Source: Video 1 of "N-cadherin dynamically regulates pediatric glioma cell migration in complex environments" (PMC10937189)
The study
The authors place spheroids of patient-derived human pediatric high-grade glioma cells on different surfaces (extracellular matrix, neurons, astrocytes) and ask what the cell-cell adhesion molecule N-cadherin does as cells move out of the spheroid.

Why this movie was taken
It compares cells with normal and reduced N-cadherin on an extracellular matrix substrate. Two panels run side by side: left, a spheroid of PBT-05 cells carrying a control shRNA (label shControl); right, a spheroid of PBT-05 cells carrying an shRNA against N-cadherin (label shNcad). Both are on laminin-coated plastic wells. The images are greyscale transmitted light from an Incucyte live-cell imager; there is no fluorescent marker. Each spheroid was seeded from about 5,000 cells. One frame every 5 min for 24 h; the clock at top right reads hours:minutes, 00:00 to 24:00. Scale bar 200 µm. Playback 15 frames per second.

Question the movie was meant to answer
Does reducing N-cadherin change how cells move out of the spheroid over laminin, and how they stay with or separate from one another, and if so, how?

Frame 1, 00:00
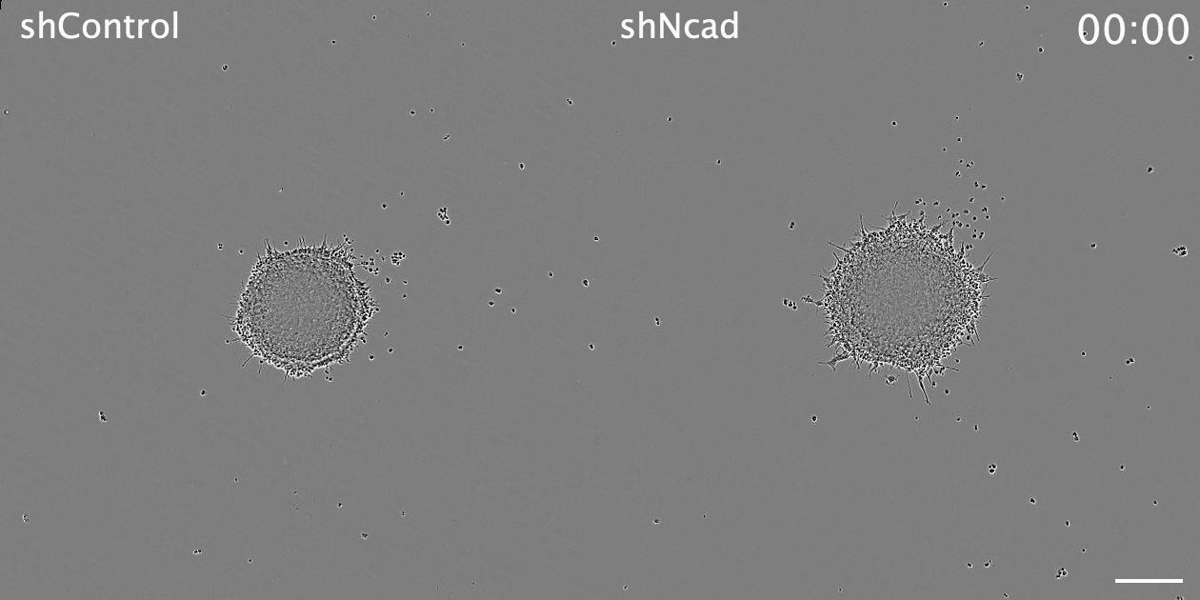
Each spheroid is a ball of a few thousand glioma cells held together largely by cell-cell adhesion. N-cadherin on one cell binds N-cadherin on its neighbour, and catenins tie that bond to actin. The laminin beneath offers a competing grip: in other cells, integrins bind laminin, and actin-driven protrusions then pull the cell body forward. A rim cell's departure therefore depends on traction against laminin, and whether it leaves alone or in company depends on how firmly its neighbours hold it. The shRNA weakens one side of that balance; cadherin loss can also alter integrin signalling, so speed as well as cohesion might change.

At time zero both spheroids are compact and have already attached, since rim cells extend thin, roughly radial protrusions onto the laminin while the interior stays densely packed. No migrating sheet or stream has formed. The N-cadherin-depleted spheroid is somewhat wider (roughly 470 versus 400 µm), and some of its protrusions reach farther, so it may have spread slightly more before filming began, or simply started larger. The small round bodies scattered around both are probably loose or dead cells and debris left from seeding; they have no visible protrusions, so I would not count them as emigrants yet.

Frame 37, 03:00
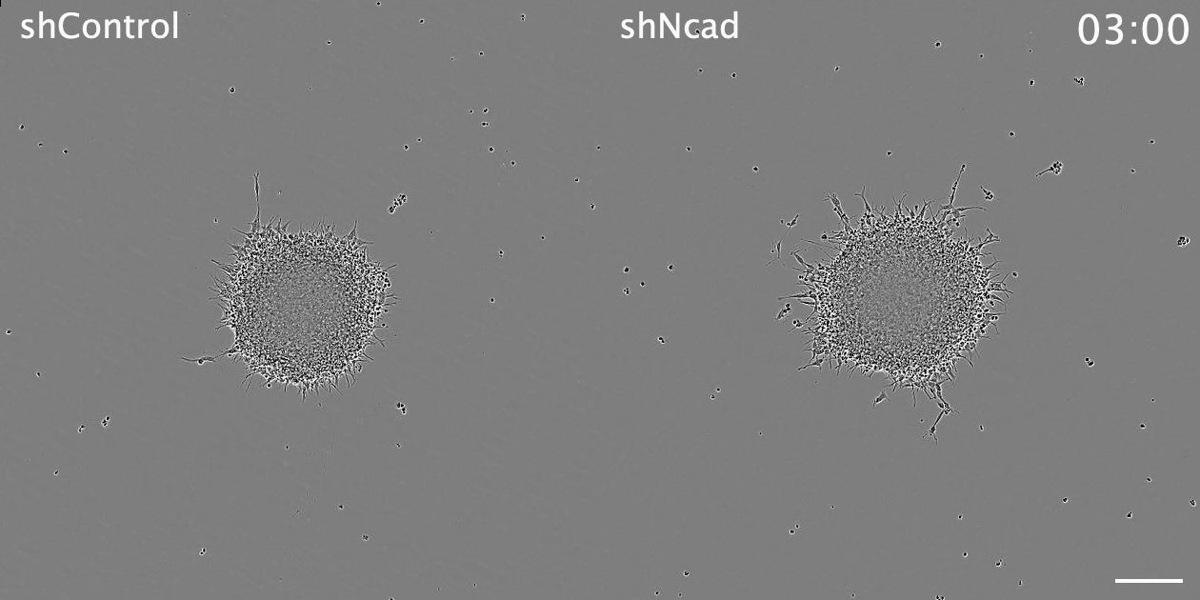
Rim cells in both spheroids are now gaining traction on laminin and flattening outward, so each mass widens by roughly 80-90 µm in three hours, with denser radial protrusions. That similar gain suggests N-cadherin loss has not grossly changed early spreading; the depleted spheroid's head start persists.

The difference is in how leaders leave. In the control, two cells have clearly advanced by 02:30-03:00, and both still trail thin processes to the rim. One sends out a long protrusion by 02:00, then moves its body along it. Around the N-cadherin-depleted spheroid, elongated cells lie free of the rim from about 01:30, and several sit apart by 03:00. Weaker cell-cell bonds probably let their trailing ends release sooner, though integrin changes could contribute.

Most round bodies keep shifting without spreading, consistent with unattached cells or debris. A few elongated cells beyond the depleted rim could be seeded strays that attached, so not every single cell is necessarily an emigrant.

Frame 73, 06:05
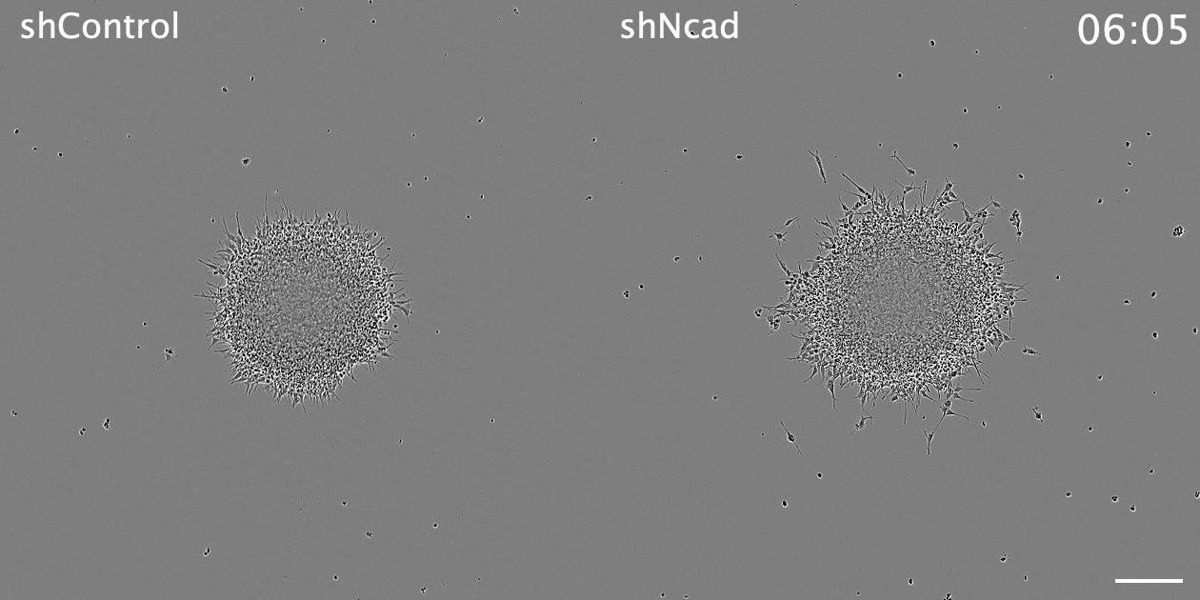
Both spheroids keep spreading at about the earlier pace, each mass gaining roughly 70-90 µm in width, so N-cadherin loss still shows no clear effect on bulk advance. Cohesion increasingly separates them. Control rim cells move out as an even, closely packed fringe of short protrusions, probably because N-cadherin contacts couple neighbours. Rim cells with less N-cadherin leave an uneven edge with gaps, and several elongated cells sit alone beyond it by 06:05.

The control's tethers proved temporary: both leaders are free by about 03:30-04:00, so normal N-cadherin levels do not prevent single-cell escape. The cell that left first elongates again at 04:00, then rounds up from 04:30 and makes little progress. The other repeatedly extends and retracts a process without moving far. Poor adhesion, stress or approaching division could explain the rounding; no division is visible.

A loose clump drifts to the control rim, reinforcing that cells outside a spheroid need not have come from it.

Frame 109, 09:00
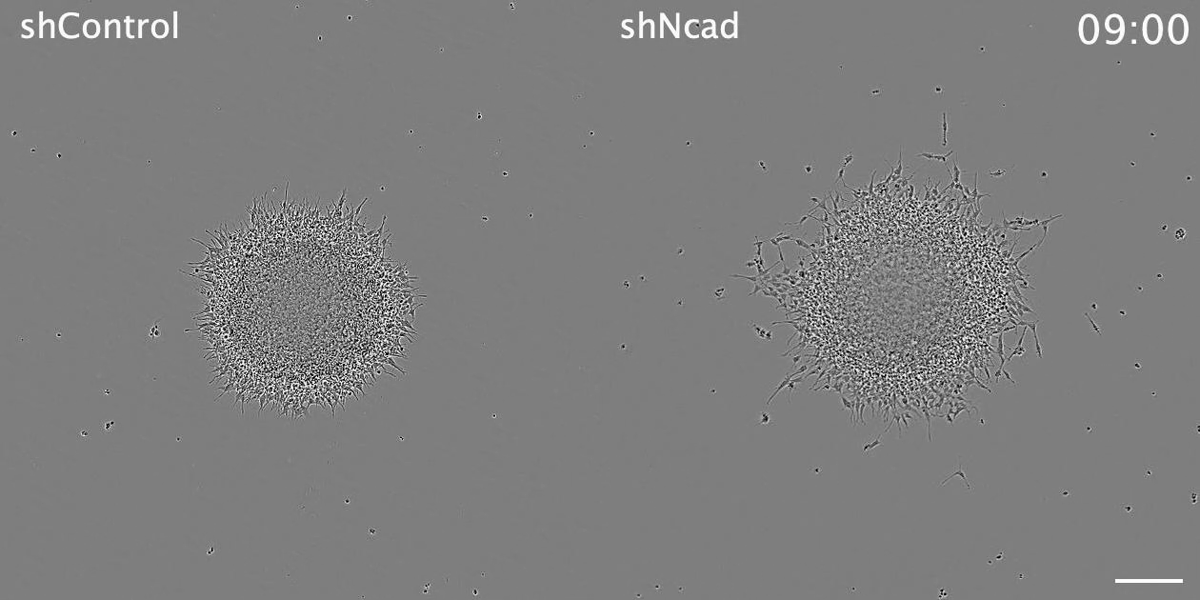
Both rims keep advancing at a similar pace, each mass gaining roughly 60-100 µm in width in about three hours, so N-cadherin knockdown mainly alters how cells travel together, with no clear effect on how fast the front moves. Control rim cells lengthen their radial protrusions but stay shoulder to shoulder. A few elongated cells appear briefly beyond that rim, around 08:00, but none is an obvious spread emigrant at 09:00.

In the depleted spheroid, gaps open within the outer band and individual bodies become distinguishable, as expected if weaker bonds let neighbours move independently. Its free cells repeatedly reorient, some lying parallel to the rim. Their number does not rise clearly, probably because some stall and the advancing rim overtakes others.

Separation is incomplete: some depleted cells align in short chains, including one beside the rim at 08:30-09:00, perhaps through residual N-cadherin, other adhesion molecules or shared paths. One free cell rounds up by 07:00 and seems paired at 07:30; division is possible but unproven.

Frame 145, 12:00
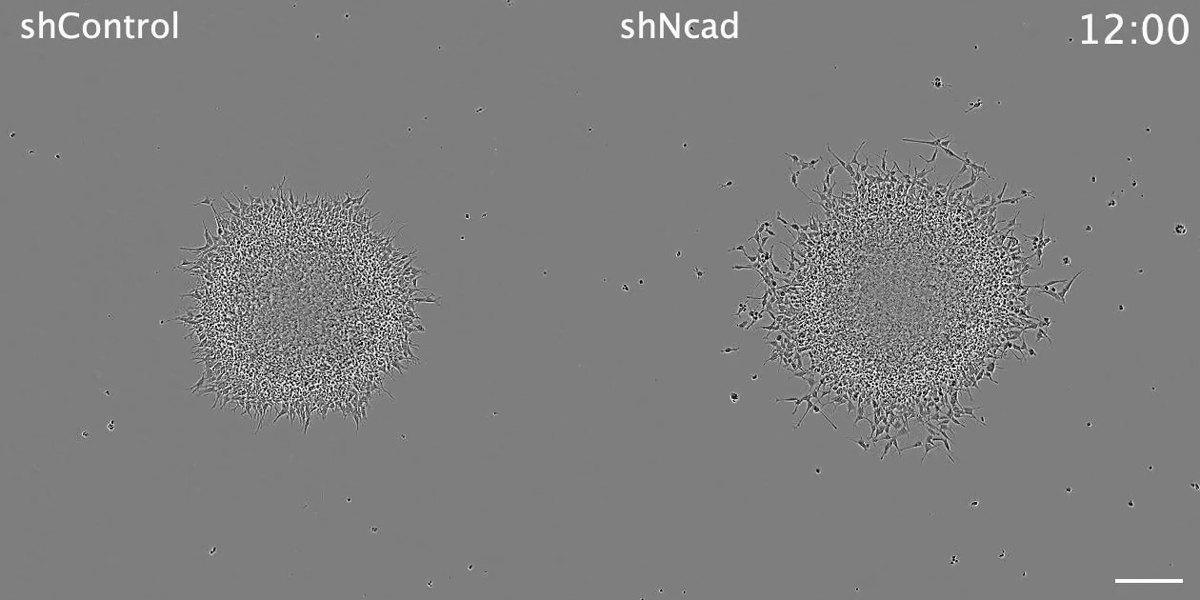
The N-cadherin-depleted front now appears to advance faster as well as more loosely: its dense mass gains roughly 70-110 µm in width, depending on axis, against about 45-55 µm in the control. This weakens my earlier reading that knockdown leaves front speed unchanged, although the ragged edge makes its width uncertain. Released neighbours probably convert laminin traction into movement more readily, but altered integrin signalling or the larger starting mass could contribute.

Control cells still move mostly as a packed fringe that takes its leaders back. One rim cell projects prominently at 10:00-10:30 and is closed up by 11:30. Two others, on one flank, do let go: each stretches out by 10:45, lies free and branched at about 11:00-11:40, and is back in contact by 12:00, one through a process from a rim neighbour, the other as the fringe reaches it. The early leader that had stalled outside the rim is likewise overtaken by about 10:20. So normal N-cadherin may act as much by re-forming contacts as by preventing release.

Depleted cells instead loosen into a broader band of spindle-shaped and branched cells. Several beyond the rim form an open group by 10:30 and remain near one another through 12:00, touching by long processes, so they can still meet and associate without packing tightly.

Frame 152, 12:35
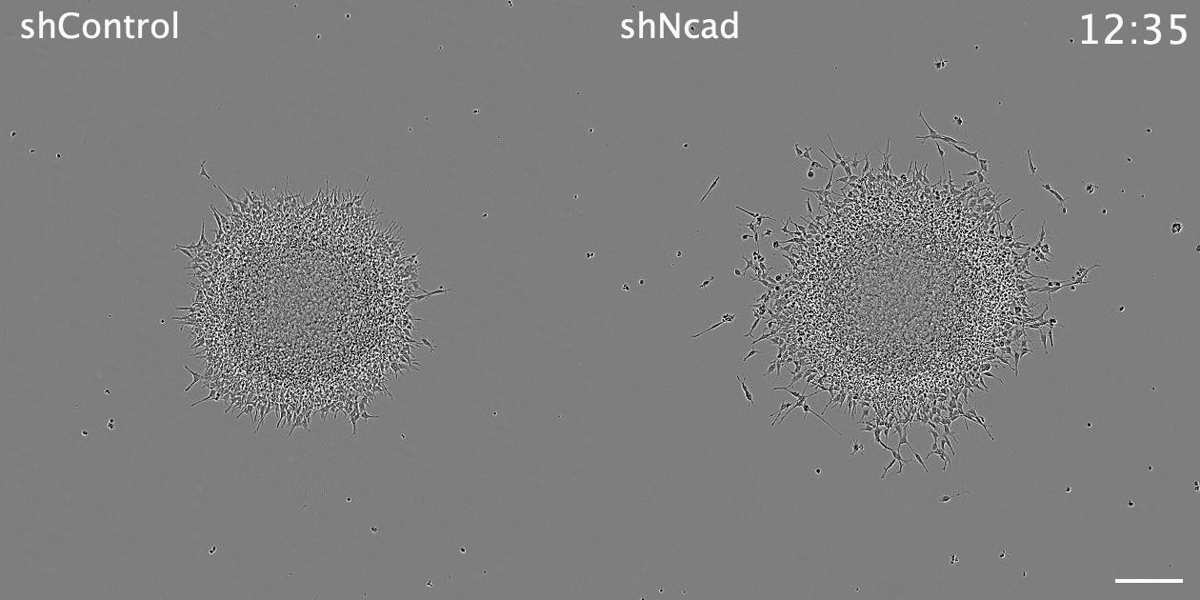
Single cells now leave or spread beyond both rims, but far more do so around the N-cadherin-depleted spheroid. In the control, the cell that let go and was regained before 12:00 leaves again: it stretches outward by 12:10 and its body clears the fringe by 12:20. Its thin trailing process still meets a neighbour's process until about 12:35, as expected if the last contact is slow to yield. It covers roughly 90 µm, then slows and re-forms a branched leading end, while its former neighbours stay packed. Normal N-cadherin thus makes escape rarer without preventing it, probably because traction occasionally exceeds neighbour adhesion.

Around the depleted spheroid, several isolated spindle-shaped cells appear from about 12:15-12:20, and a pair appears abruptly at 12:25. Some lie where round bodies sat at 12:00, and one well beyond the rim visibly elongates, so I dismissed those bodies too readily: some are probably living cells that have gripped laminin or resumed polarised movement. Not all these spindles are therefore fresh emigrants. Cells in the open group lengthen and shift but stay linked, so looser cohesion still permits contact.

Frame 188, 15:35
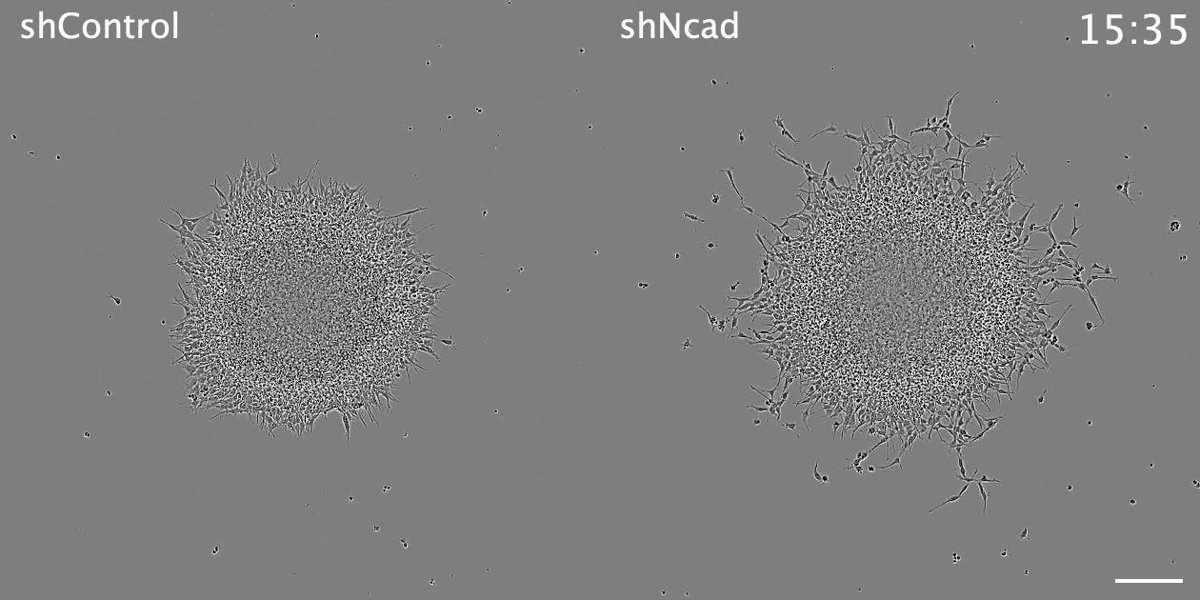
Leaving the spheroid still isn't a one-way step for either population. The depleted rim keeps feeding loose, branched cells outward, but many meet again: a star-shaped group beyond one edge, recognisable by 13:35, still touches by long processes at 15:35, and another network spreads from the rim beside it. Those contacts probably use residual N-cadherin or other adhesion molecules. Several isolated spindles are no longer recognisable by 13:05; they may have rounded up or moved.

In the control, the earlier escapee turns along the rim and is caught by the advancing fringe by about 14:05-14:35. Another rim cell stretches out at 13:05-13:35, separates by 14:05 and travels well clear by 15:35. On the opposite flank a third cell hovers just outside the fringe, repeatedly losing and regaining contact with the same few neighbours, so most releases are still short-lived. A clump drifts in and meets the rim at 14:05, so some peripheral cells may be arrivals.

Dense masses widen by roughly 60-70 µm in the control and 70-90 µm after knockdown. The depleted front again gains more, but the difference is modest; cohesion still differs more clearly.

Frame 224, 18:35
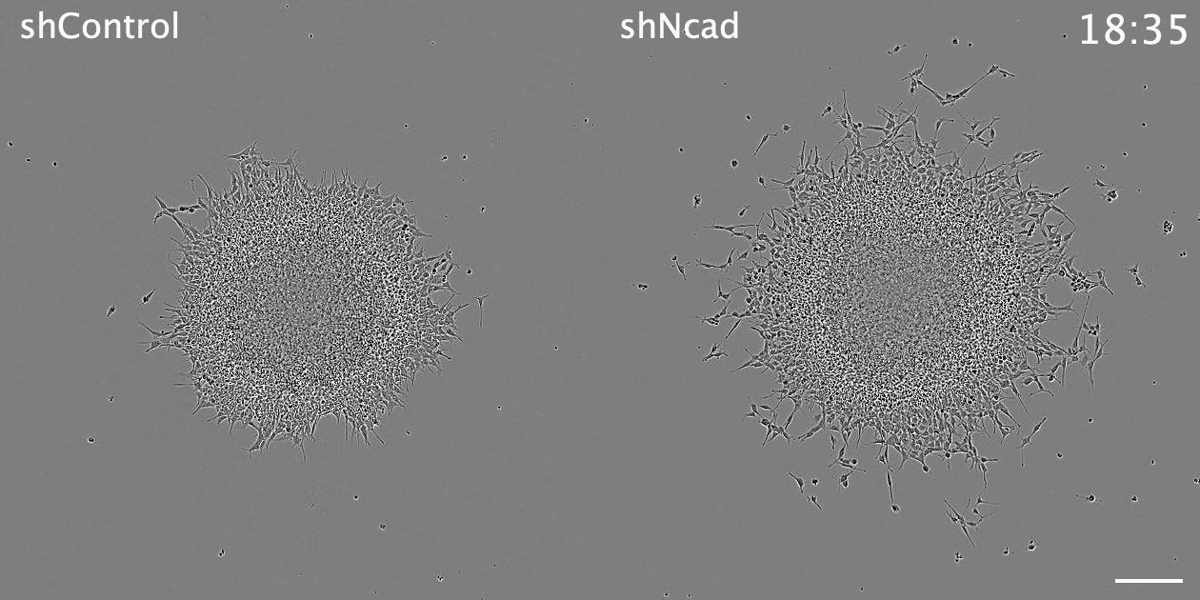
Knockdown cells can now leave as loose, linked groups, so weaker N-cadherin adhesion doesn't simply produce solitary cells. A cluster projecting from the rim at 15:35 becomes an arc by 16:35 and lies clear by 18:35, its cells bridged by long, thin processes. Those links are probably transient, built on residual N-cadherin or other adhesions: the earlier star comes apart within about 15 minutes, by 15:50. The chain that had tied it to the rim then lets go by 16:35, and shed cells from the two regroup, so by 18:35 a new loose group spreads in nearly the same area. The rim also opens into a network around cell-free gaps.

Control cells mostly advance as multicellular prongs. One broadens at its tip by 18:05 yet stays joined at its base, as expected if neighbours follow a leader without releasing it. Yet release is more frequent than before: on one flank a rim cell stretches out at 17:05, is free by 17:35, then turns parallel to the rim and branches, making little outward progress. On the opposite flank another is free by 17:35 and rounds up by 18:05; a second cell leaves the rim there by 18:15 and joins it by 18:25, so freed control cells also pair up again.

Dense masses widen by roughly 55-70 µm in the control and 80-100 µm after knockdown. This again points to a faster depleted front, though its ragged edge and larger starting size limit confidence.

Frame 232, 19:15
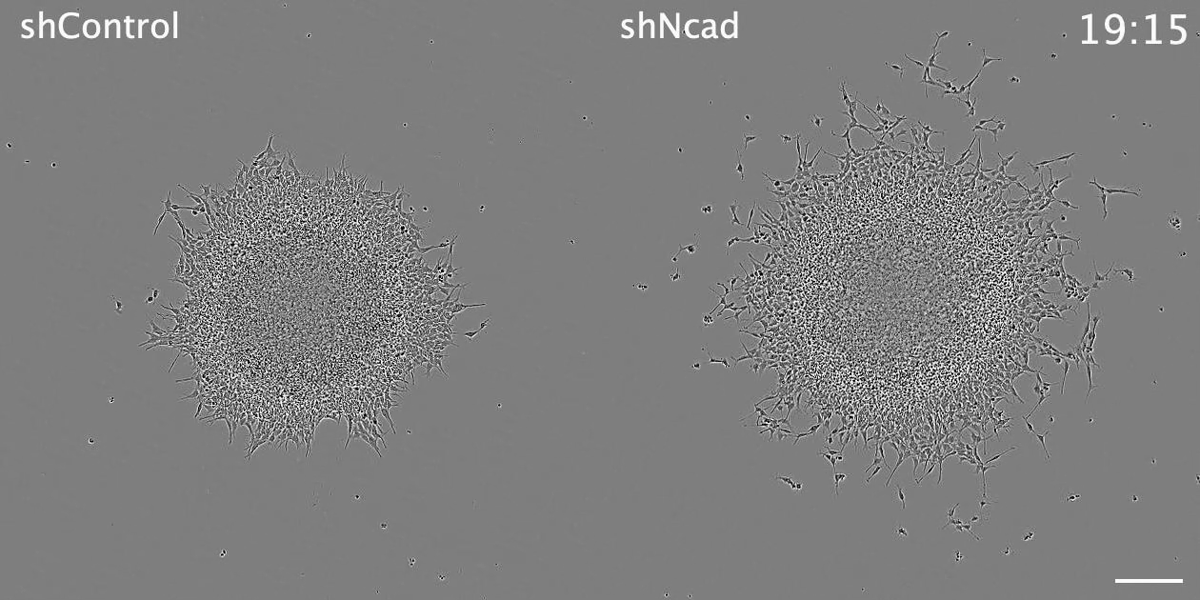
Cells around the N-cadherin-depleted spheroid are switching between compact and spread states within tens of minutes, so a single frame probably undercounts live emigrants. Beyond the rim, a compact clump at 18:35 extends spindle-like processes by 18:50 and is star-shaped by 19:15. Meanwhile a spindly group on another side draws in by 18:50 and stays compact. Cycles of actin protrusion, laminin grip and contraction or release could explain both; stress or division might contribute to the rounding.

The detached arc branches into a fuller network, and cells now lie between it and a loose group near the rim, so weak adhesion still allows links to be remade.

In the control, the escapee that had turned parallel to the rim shortens and turns outward again close to it, making no lasting headway, while the pair on the opposite flank stays joined, one cell round and the other elongated. The broad prong narrows to a point but keeps its base, consistent with neighbours following its leaders. Neither dense mass widens clearly in these 40 minutes, so front speed cannot be judged here.

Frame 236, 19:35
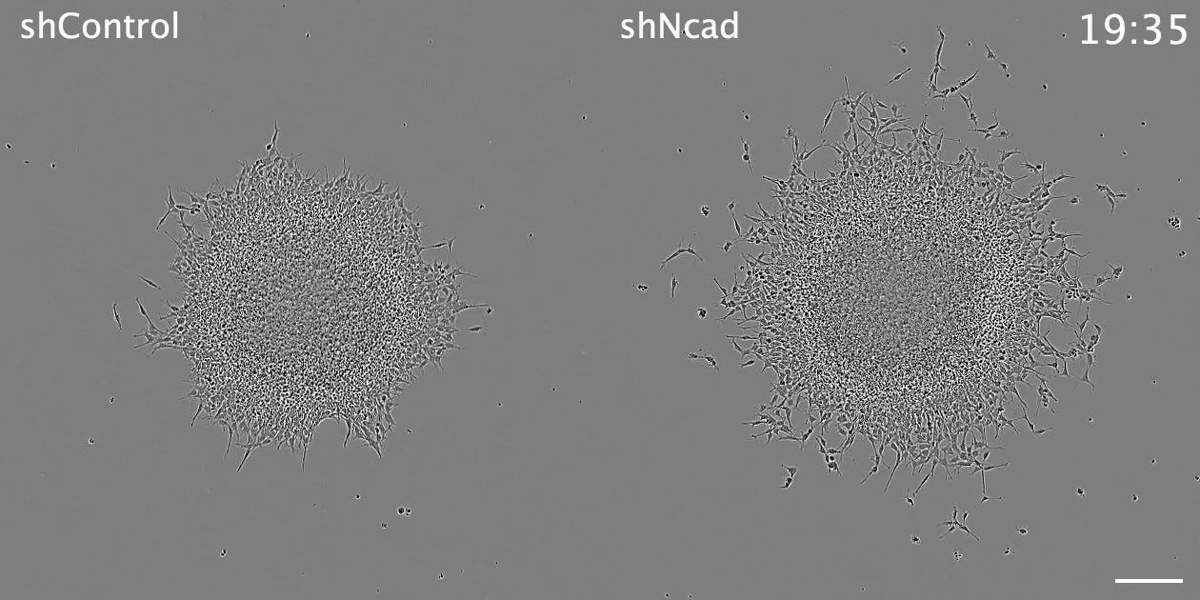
Both populations contain detached living cells that pause and then re-grip laminin, so a lone spindle isn't proof of fresh escape, even in the control. The joined pair beyond one control flank lets go at 19:15-19:20 and both cells spread; one is a clear spindle by 19:35, and the other meets a process from a nearby rim prong. The cell that left at 14:05, back near this flank since about 18:25, re-extends from a compact shape beside them. All three came from the rim, and the pair formed when two separate cells met, so this parting isn't a division.

N-cadherin-depleted cells run the cycle in both directions. One compact group extends long processes from about 19:25 and forms an arc by 19:35. On the opposite side, a branched group stays extended through 19:30, then becomes compact within five minutes. Such a rapid change fits release of adhesions and actomyosin contraction better than slow migration. The far network also loosens: some cells stay joined in a chain while others separate, so those links remain short-lived.

The control's broad prong sends a slender leading process farther out but keeps its base, again suggesting neighbours hold the leader. Neither dense mass clearly widens over these 20 minutes.

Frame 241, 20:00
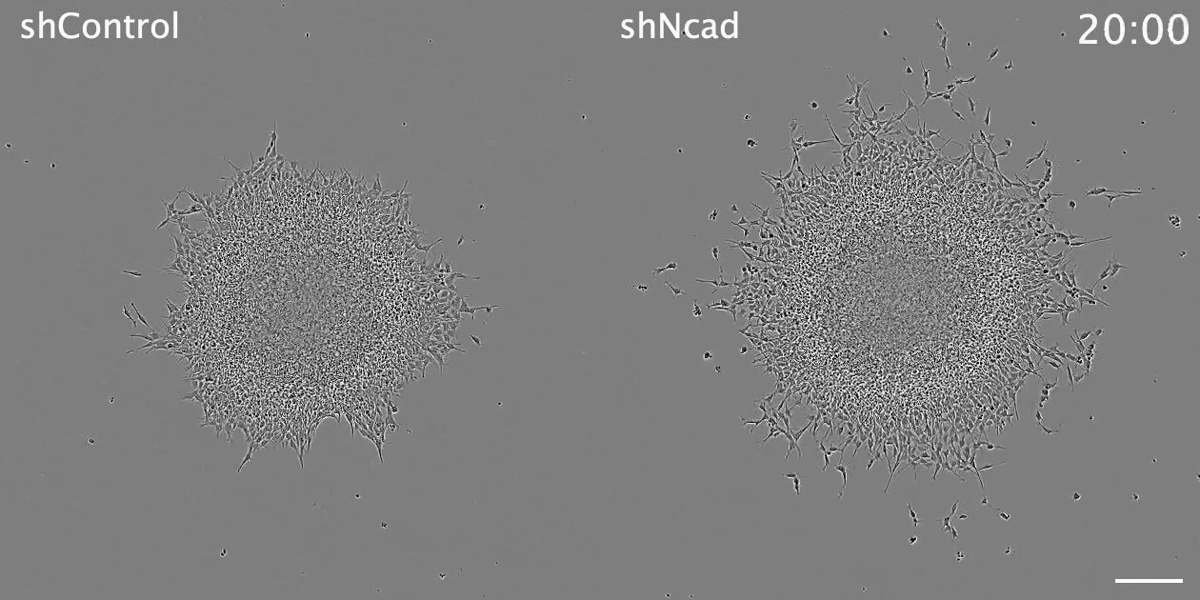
Groups of N-cadherin-depleted cells are detaching from the rim as well as breaking up beyond it, which fits weak links that hold briefly and then yield to traction or contraction. Along one side of the rim, a branched projection stretches away and appears separate by about 19:50. On another, rim cells draw up into a curved row of compact bodies that has nearly or fully parted from its neighbours by 20:00.

Farther out, the arc straightens by 19:40, then shortens to a small group slightly farther from the spheroid. The opposite branched group instead elongates into a chain by 19:45, probably through renewed protrusion and laminin grip. The far network fragments further and the star loses some arms.

In the control, one detached spindle turns to point outward by 19:45 and advances roughly 50 µm, while the other comes to lie beside a cell near the rim. The prong stays attached, and its neighbours remain packed. Neither dense mass clearly widens.

